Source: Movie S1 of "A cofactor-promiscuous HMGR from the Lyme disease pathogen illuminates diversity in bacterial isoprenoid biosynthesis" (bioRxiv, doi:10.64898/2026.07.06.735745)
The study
The authors use IPTG-inducible CRISPR interference to silence hmgr, the gene for HMG-CoA reductase in the mevalonate pathway, in Borrelia burgdorferi, and ask what the enzyme does for the cell. They also characterise the purified enzyme.

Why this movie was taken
It is the control of a pair. It shows strain CJW_Bb662 (B31 K2 carrying the hmgr CRISPRi plasmid) without IPTG, so silencing is not induced; the companion movie shows the same strain with IPTG. Cells lie on a pad of BSK-II medium with 3% agarose, used to reduce their motility, in a microscope enclosure at 37 °C. Single panel, phase contrast, 100× objective; no fluorescent marker. One frame every 5 min; the printed clock (hh:mm) runs from 00:00 to 23:10. Scale bar 5 µm. The frames carry no treatment label; the identification as the control rests on the file's caption and is not fully certain.

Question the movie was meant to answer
What do the cells' shape, size, number and movement look like over about a day on the pad?

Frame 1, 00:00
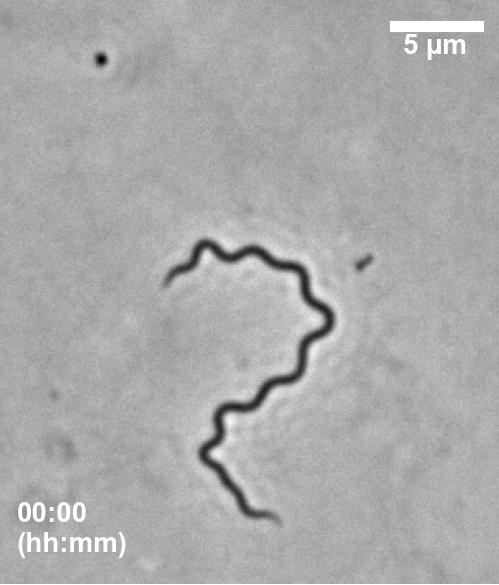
A single *Borrelia burgdorferi* spirochete lies on the pad: a long protoplasmic cylinder with a peptidoglycan wall, enclosed by an outer membrane. Between wall and outer membrane run periplasmic flagella, anchored near both poles. From other work, these filaments bend the cylinder into its flat wave, and their rotation drives swimming. The cell elongates by inserting wall material in zones, chiefly at mid-cell, which later becomes the division site.

That wall synthesis needs a lipid carrier, undecaprenyl phosphate, built from isoprenoid units. *Borrelia* makes these through the mevalonate pathway, where HMGR converts HMG-CoA to mevalonate. Silencing *hmgr* should therefore threaten growth and envelope integrity. Here, without IPTG, HMGR should remain near normal, so this cell, if it is indeed the control, sets the baseline.

At the start the cell looks healthy. Its body is uniformly phase-dark and even in width, with no bulge or bleb, and regular waves of roughly 3 µm imply intact flagella and wall. The poles narrow and fade, perhaps tilting out of focus. At about 30 µm along its contour it is long for this species, so it is probably late in its cell cycle, though no constriction is visible. One frame cannot show growth or motility.

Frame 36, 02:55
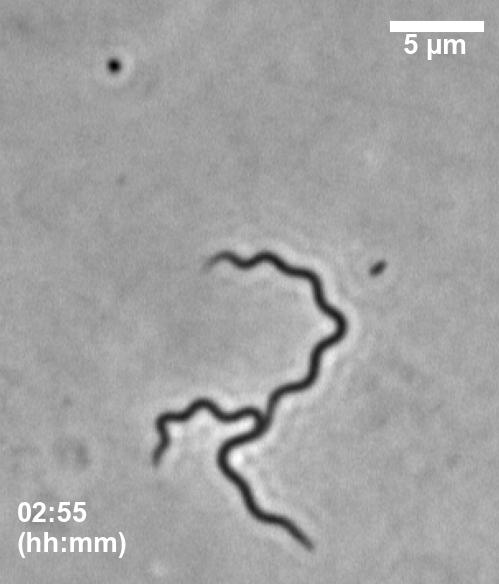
The spirochete is swimming back and forth within its own track while it elongates and divides. Its waves stay nearly fixed on the pad while the body slides several micrometres through them: by 01:30 the upper pole has doubled back on itself, by 01:55 the lower pole has pushed out, and by 02:25 the upper end has looped while the lower retracts. Rotating periplasmic flagella normally send waves backward along a swimming cell (PMC11750108); here the agarose probably holds the waves in place, so the body slides instead, and the reversals imply working motors.

A thin, pale stretch near mid-cell shows from about 00:20 and pales further. It stays 52–54% of the way along the body as the cell slides, so it is almost certainly the division constriction. The contour meanwhile grows from about 29 to 35 µm by 02:35, consistent with sustained wall synthesis. At 02:40 two bodies overlap at the sharp bend, and at 02:45 a third free tip juts out there, which one unbranched cell cannot supply. Fission therefore fell at about 02:35–02:45. At 02:55 one daughter's new pole touches the other's hairpin bend; each is roughly 16–19 µm, as mid-cell fission predicts. Their even, unblebbed outlines suggest sound envelopes.

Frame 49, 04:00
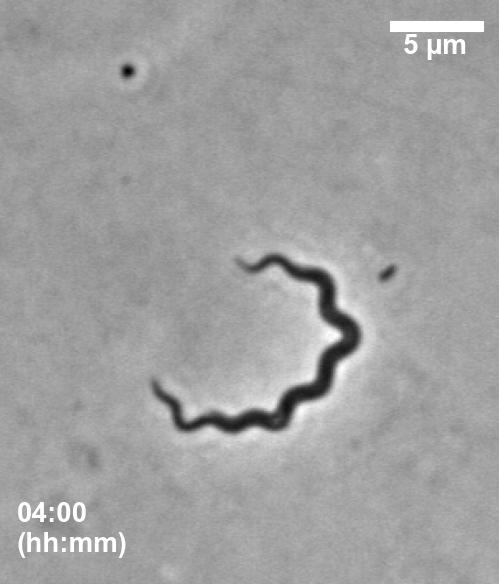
With division complete, two daughter spirochetes slide past each other along one shared curved track. By 03:05 the lower daughter has left its hairpin and lies alongside its sister, giving a thick middle with a single thin body at either end. At 03:15 the strands part and one tip points off the track, and at 03:40 two tips lie together at the upper end while the lower end still tapers. A single folded cell would probably show a rounded bend there, so this agrees with separate daughters.

The thickening is therefore two cylinders side by side, not swelling. Near-complete overlap at 03:30 spans about 19 µm, about half the mother's final length, and by 04:00 the cells are partly offset again. These repeated shifts imply active, reversing flagellar motors in at least one cell; agarose, or a groove worn into it, probably keeps the pair together. Counting the overlapped stretch twice, the combined contour is about 37 to 38 µm throughout, so growth within this hour is too small to separate from the error of the trace.

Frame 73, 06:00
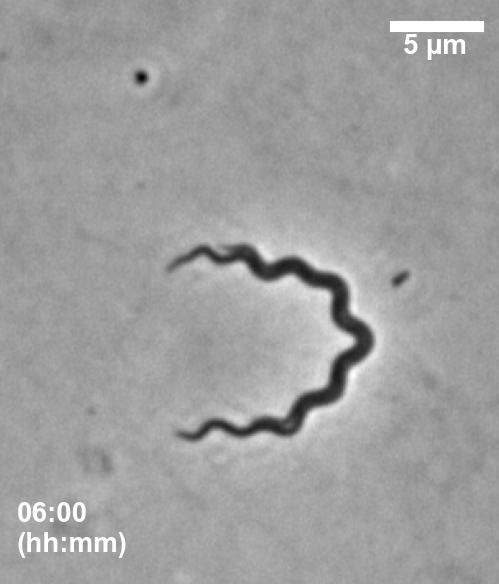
The two daughters remain paired and motile, and they are probably elongating. At 05:20 four free tips show at once, two at each end of the track, which settles that these are separate cells and that fission is complete.

The pair gathers into near-full overlap by 04:40, when the lower single-cell end has drawn in. It slides out again by 05:00, overlaps at 05:20 and is offset once more by 06:00. Through all this the track's main bends persist, so both cells probably follow the same groove in the agarose with their waves in register. Their tips still bend independently, one standing almost perpendicular to the track at 05:20, consistent with working flagella in both cells.

At 05:20 the daughters trace to roughly 20–22 µm, against about 17–19 µm earlier. Overlap makes this approximate, but the increase suggests wall synthesis continues, as expected with uninduced *hmgr*. Neither cell shows a bleb or a new constriction.

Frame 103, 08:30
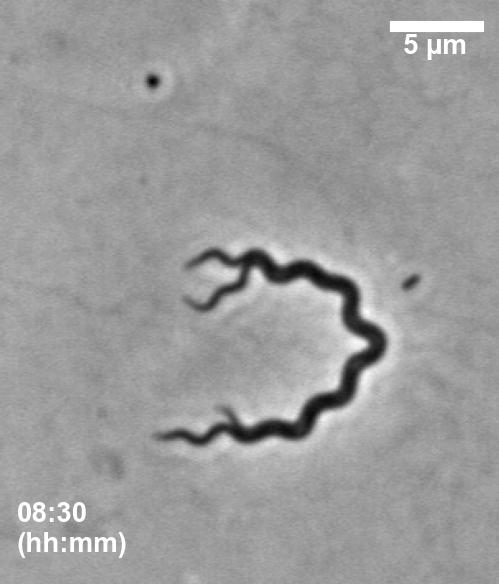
The two daughters are still sliding past each other, and they are probably still elongating toward their own divisions. From near-full overlap at 06:25, they slip lengthwise by several micrometres. By 07:15, roughly 8 µm of one cell projects alone at each end of the track; by 07:40 they have largely re-overlapped, and four tips show again at 08:30. One upper tip repeatedly takes a path inside the curve, as if a second route has opened in the agarose. Such reversals and independently bending tips imply active flagellar motors, while agarose probably keeps the pair together.

Counting the overlapped stretch twice, mean length rises from roughly 24 µm at 06:00 to 27 µm now. The estimate is approximate, but continued wall synthesis fits a working supply of isoprenoid carrier with uninduced *hmgr*. The cells are nearing the mother's starting length of about 30 µm, yet neither shows a clear constriction or bleb, although overlap would hide an early one at mid-cell.

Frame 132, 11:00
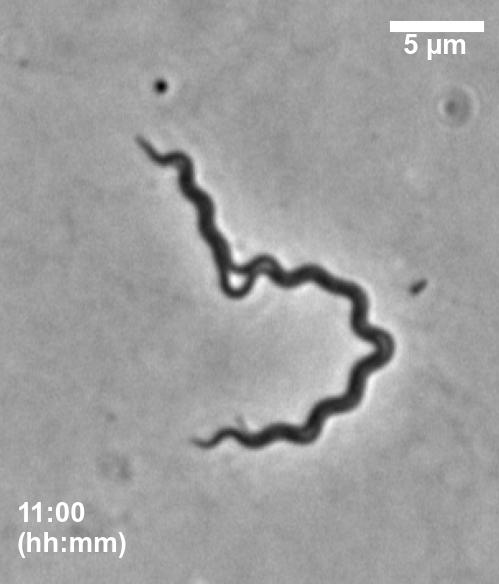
The daughters have opened a new path out of their old track, and both are probably still elongating. By 08:45 one cell has turned its upper end outward, while the other still slides in and out along the inner route. By 09:15 the second follows its sister outward through a small loop inside the curve. Its tip is free again at 09:45, pointing inward, and once more at 10:05, and each time it has rejoined by the next frame; the double-width arm then extends to about 9 µm by 11:00. The loop is the second cell's detour, not a bleb or branch. Its repeated attempts suggest reversing flagellar motors push the pole until it finds the groove its sister has opened.

The opposite end withdraws only about 2 µm, so sliding alone cannot account for the longer arm. Counting overlap twice, mean length is now roughly 33 µm against 27 µm, close to double the newborn daughters and nearly the length at which the mother divided. The combined contour has been growing by about 7% per hour, which is consistent with sustained wall synthesis. Division should therefore be near, but no clear constriction is visible, and overlap could hide one.

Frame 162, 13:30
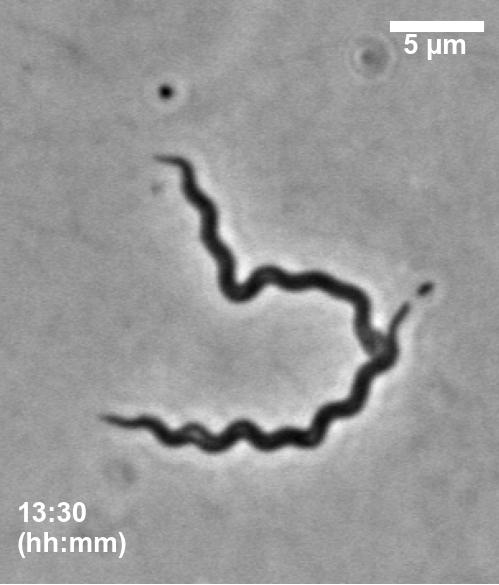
One of the two cells has almost certainly divided: at 12:55 a new thin tip juts outward from the sharpest bend, where none was visible five minutes earlier. It withdraws and re-emerges but persists at 13:30. Both arms of the track stay double-width, while only a single thin strand crosses the bend beside the tip, so an old pole is unlikely to have slid there. The junction lies roughly 20 µm from each end, as expected for mid-cell fission, and the event comes about 10 h after the first division. The thin, paler crossing strand may carry the other cell's constriction, and the fan beside it at 13:30 may be the sister's new pole; overlap prevents a firm count of three or four cells.

Before this, one upper pole had left the groove by 11:15, re-entered by 11:40, and by 12:00 its detour had closed. The cells therefore remained motile late in their cycle. Combined length rises from roughly 66 to 75 µm, so growth has continued, with no bleb, consistent with an adequate isoprenoid supply. The speck near the new tip was there from the start and is not shed envelope.

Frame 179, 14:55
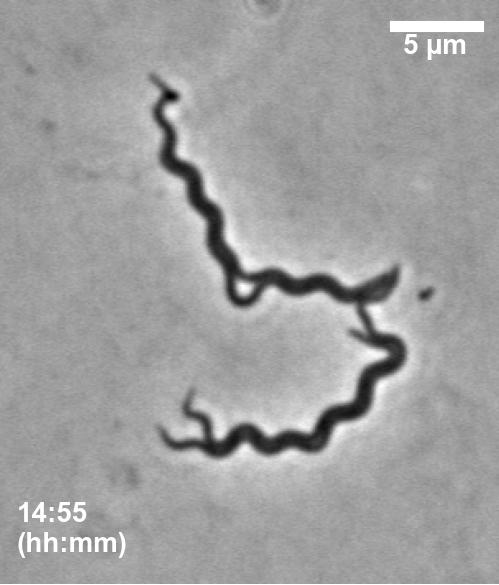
Both daughters have now almost certainly divided, making four cells. At 13:40 the upper pair ends in a stub, with only a faint thread crossing to the bend, and by 13:50 free tips point away from both sides of the junction. At 13:55 one lower cell has darted several micrometres into the upper pair: the outer half of the lower arm becomes single-width, the middle arm thickens to about three bodies, and a free tip shows at its far end. From then on the single body bridging the two arms is this fourth cell, an overlap and not an undivided link. At 14:40, two poles of the upper pair, one lower pole at the bend and the bridge are all visible. The second round of fission thus comes about 10–11 h after the first, with the sisters within about an hour of each other.

The new cells are motile: the bridge widens at 14:25 and thins again by 14:40 as lower cells slide in and out, and the upper end, withdrawn at 13:30, has advanced about 4 µm to pass the round speck. The loop is one strand cutting across the old bend. The fan at 14:55 is probably poles spread or sweeping, since slender tips occupied that site earlier, although local swelling cannot be excluded. Two rounds of successful division fit a working wall-precursor supply.

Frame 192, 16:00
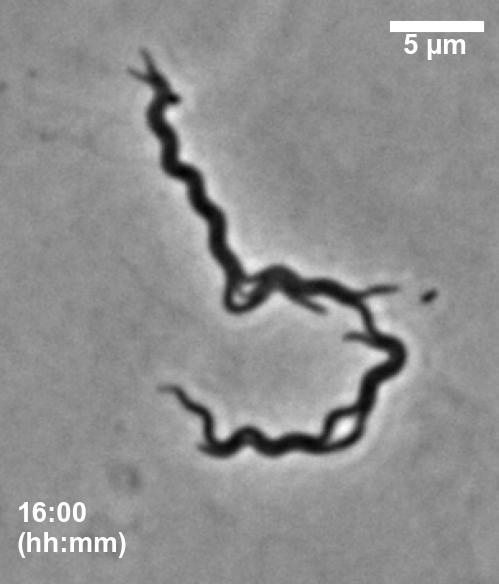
All four cells can now be accounted for, and they remain motile. At 15:40 seven free tips are visible: two at the upper end, two from the upper pair along the middle arm, one at the bend and two at the lower end. The eighth pole must lie where the bridge runs into the upper pair, which supports four separate cells.

One upper cell probably slid back about 4 µm between 14:55 and 15:05. The fan vanished, leaving a slender tip there, while the tip inside the curve, missing at 14:55, reappeared and the upper end thickened as a second pole arrived. The fan was therefore spread or sweeping poles, not swelling.

Below, one pole repeatedly withdraws and re-emerges, as expected of reversing flagellar motors. At 16:00 it has drawn in again as the double arm opens into two even strands. Probably the sliding cell has buckled out of the shared groove. The outlines show no bleb, consistent with sound envelopes, but overlap prevents a reliable growth estimate over this hour.

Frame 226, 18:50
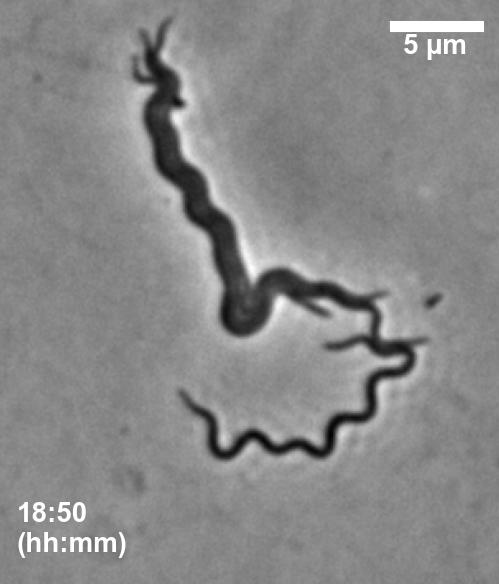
One of the two lower cells has moved into the upper pair, so three spirochetes now lie side by side and one remains below. It went by trial and reversal. It pushed in at 16:05–16:10 and again at 16:25–16:30, each time thickening the upper arm and thinning the lower one, and backed out within about ten minutes. By 16:50 it had slid in for good, roughly 10 µm in ten minutes. The buckle vanished at that moment, and the migrant's trailing pole now juts from the bend, its tail forming the narrow link. The broad upper arm is therefore a bundle, not swelling, and the loop at its sharp bend filled in just as the third cell arrived.

At 18:50 eight poles can probably be assigned, taking the hook at the upper end as one bent tip, which fits four cells without a third division. Upper tips extend and withdraw, and one lies along the link from about 17:30 to 18:30, consistent with active flagellar motors. The sharp bend has widened from about 1.7 to 2.5 µm since 17:50, probably by added or spread strands, although local swelling cannot be excluded.

The solitary cell lengthens from about 21 µm at 17:10 to 22–24 µm, and the rough mean is 27 µm, against about 19 µm at 13:30. Growth has thus probably continued. The exposed cell remains even and unblebbed.

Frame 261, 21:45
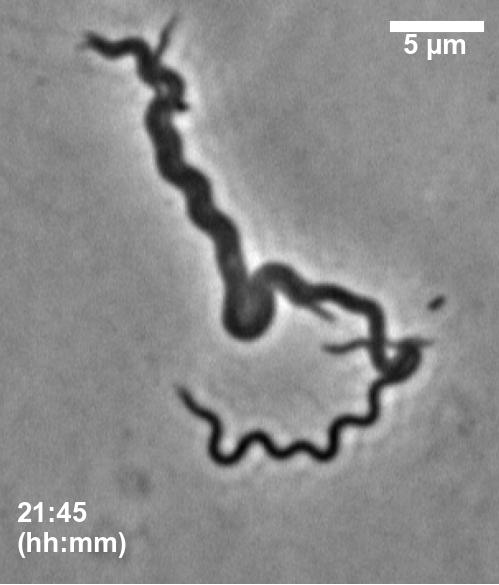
The three-cell bundle pushes outward at both ends, consistent with continued elongation. By 19:10 the upper-arm pole that had pointed toward the rod-shaped speck has again turned down along the migrant's tail, doubling the narrow link, and this time it stays. By 19:50 another pole has left the upper end by about 3 µm, while an inner pole of the bundle extends and bends. At 20:45 the inner pole withdraws in the same five minutes that the upper path thickens and the nearby hook disappears. One cell has therefore probably slid upward into the agarose the leader had opened. Sliding could spread the ends in this way, so growth of the bundle is not proven.

At the lower bend, the doubled link presses across the solitary cell's hairpin and by 21:05 meets its far limb, turning the hairpin into a closed loop that is filling with strands by 21:45. The visible gap argues against a bleb. The solitary cell's lower pole barely moves, but its traced contour rises from about 22.5 to 23.5 µm by 20:55. That is slower than the roughly 7% per hour of the first two cycles, although its fading inner tip makes this uncertain.

No third division is evident. The exposed middle of the solitary cell shows no constriction, and at the earlier 10–11 h spacing division would be due at about 23–25 h, around or after the movie's end.

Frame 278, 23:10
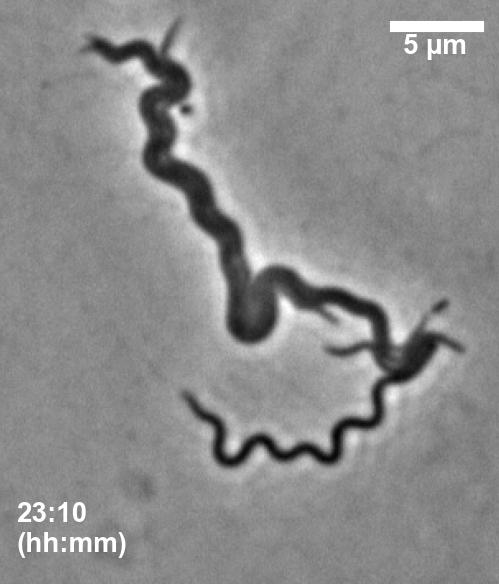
The bundled spirochetes are still motile, and their bundle is buckling. Between 22:20 and 22:40 the waves of its upper half become tighter and wider, their sideways span growing from about 1.2 to 1.9 µm, while both ends barely move. More contour between nearly fixed ends fits continued elongation against the agarose, but sliding or a change in flagellar bending could do the same. The dot now standing free beside the bundle is not cell material: it is the round speck present since the start, which the bundle had been touching and has bent away from.

At the lower bend the loop fills in, then by 22:55 two slender tips spread outward, one reaching the other, rod-shaped speck. The filled loop therefore probably held a folded pole that has now swung free. A new division there is possible, since poles also appear at fission, but overlap prevents a firm count.

The solitary cell stays even and unblebbed and shows no mid-cell constriction such as the founder cell showed more than two hours before it divided. Over the day one cell became at least four by two rounds of fission, an envelope baseline consistent with uninduced *hmgr* silencing, if this is the control.

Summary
*Borrelia burgdorferi* lengthens its wave-shaped cylinder by adding wall, mainly at mid-cell (PMC13393453), then divides there; periplasmic flagella bend and move it. From other work, wall building needs isoprenoid precursors supplied through HMGR and the mevalonate pathway (PMC3364977).

One cell grew from about 29 to 35 µm as a mid-cell constriction deepened from about 00:20, and divided at about 02:35–02:45; four free tips at 05:20 confirmed two cells. The daughters, first about 16–19 µm, slid back and forth along a shared track, probably a groove in the agarose, and lengthened to roughly 33 µm by 11:00. A new tip at 12:55 marked the first fission of the second round, and by about 13:50–14:00 the other daughter had almost certainly divided too, 10–11 h after the first fission. At 15:40 seven tips were visible, with the eighth inferred. One lower cell entered the upper pair and backed out twice, then joined it by 16:50, leaving one cell alone. The bundle later advanced and buckled. Sustained growth and division imply adequate wall synthesis, but HMGR itself was not measured.

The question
The movie answers partly. Number is clearest: one cell becomes two (02:45, confirmed 05:20), then at least four (about 14:00, tips counted at 15:40). Cells are long, wavy and even in width wherever they lie singly, notably at 00:00 and in the solitary cell at 23:10; no definite bleb appears. Size: cells born at about 16–20 µm lengthen to about 33–38 µm before dividing, the combined contour growing by about 7% per hour until 13:30 (doubling in 9–10 h); later overlap makes size uncertain, and the solitary cell reached only about 23.5 µm by 20:55, probably growing more slowly. Movement persists as reversing slides and bending tips (02:25, 07:15–07:40, 16:05–16:50), with little dispersal. Overlap hides late cell number and parts of the bundle. In the companion movie, described as induced, the single cell instead stops dividing and swells into a round body by about 13:30, which supports the control identity here. Each movie follows one lineage, so the contrast is illustrative.

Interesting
1. Related cells stay together for hours, sliding with their waves in register. They may share an agarose groove, adhere, or couple hydrodynamically. The association is certain, its cause is not. Compare softer gels and liquid, and mix differently labelled unrelated cells.

2. The bundle buckles between 22:20 and 22:40 while its ends barely move. Growth against agarose could compress it, though sliding or altered flagellar bending could do the same. Confidence in growth is moderate to low. Film non-motile but still helical motor mutants, with and without a wall-synthesis inhibitor, and track labelled cell contours.

3. The sharp bend in the upper bundle, an open loop at 16:00, filled at 16:50 as a third cell arrived, widened from about 1.7 to 2.5 µm between 17:50 and 18:50, and has a paler centre by 21:45. Stacked or splayed strands are most likely, but local swelling or a bleb is possible, which would matter for this envelope baseline. Confidence is moderate. Membrane dye, a fluorescent D-amino acid wall label and three-dimensional imaging would distinguish them.

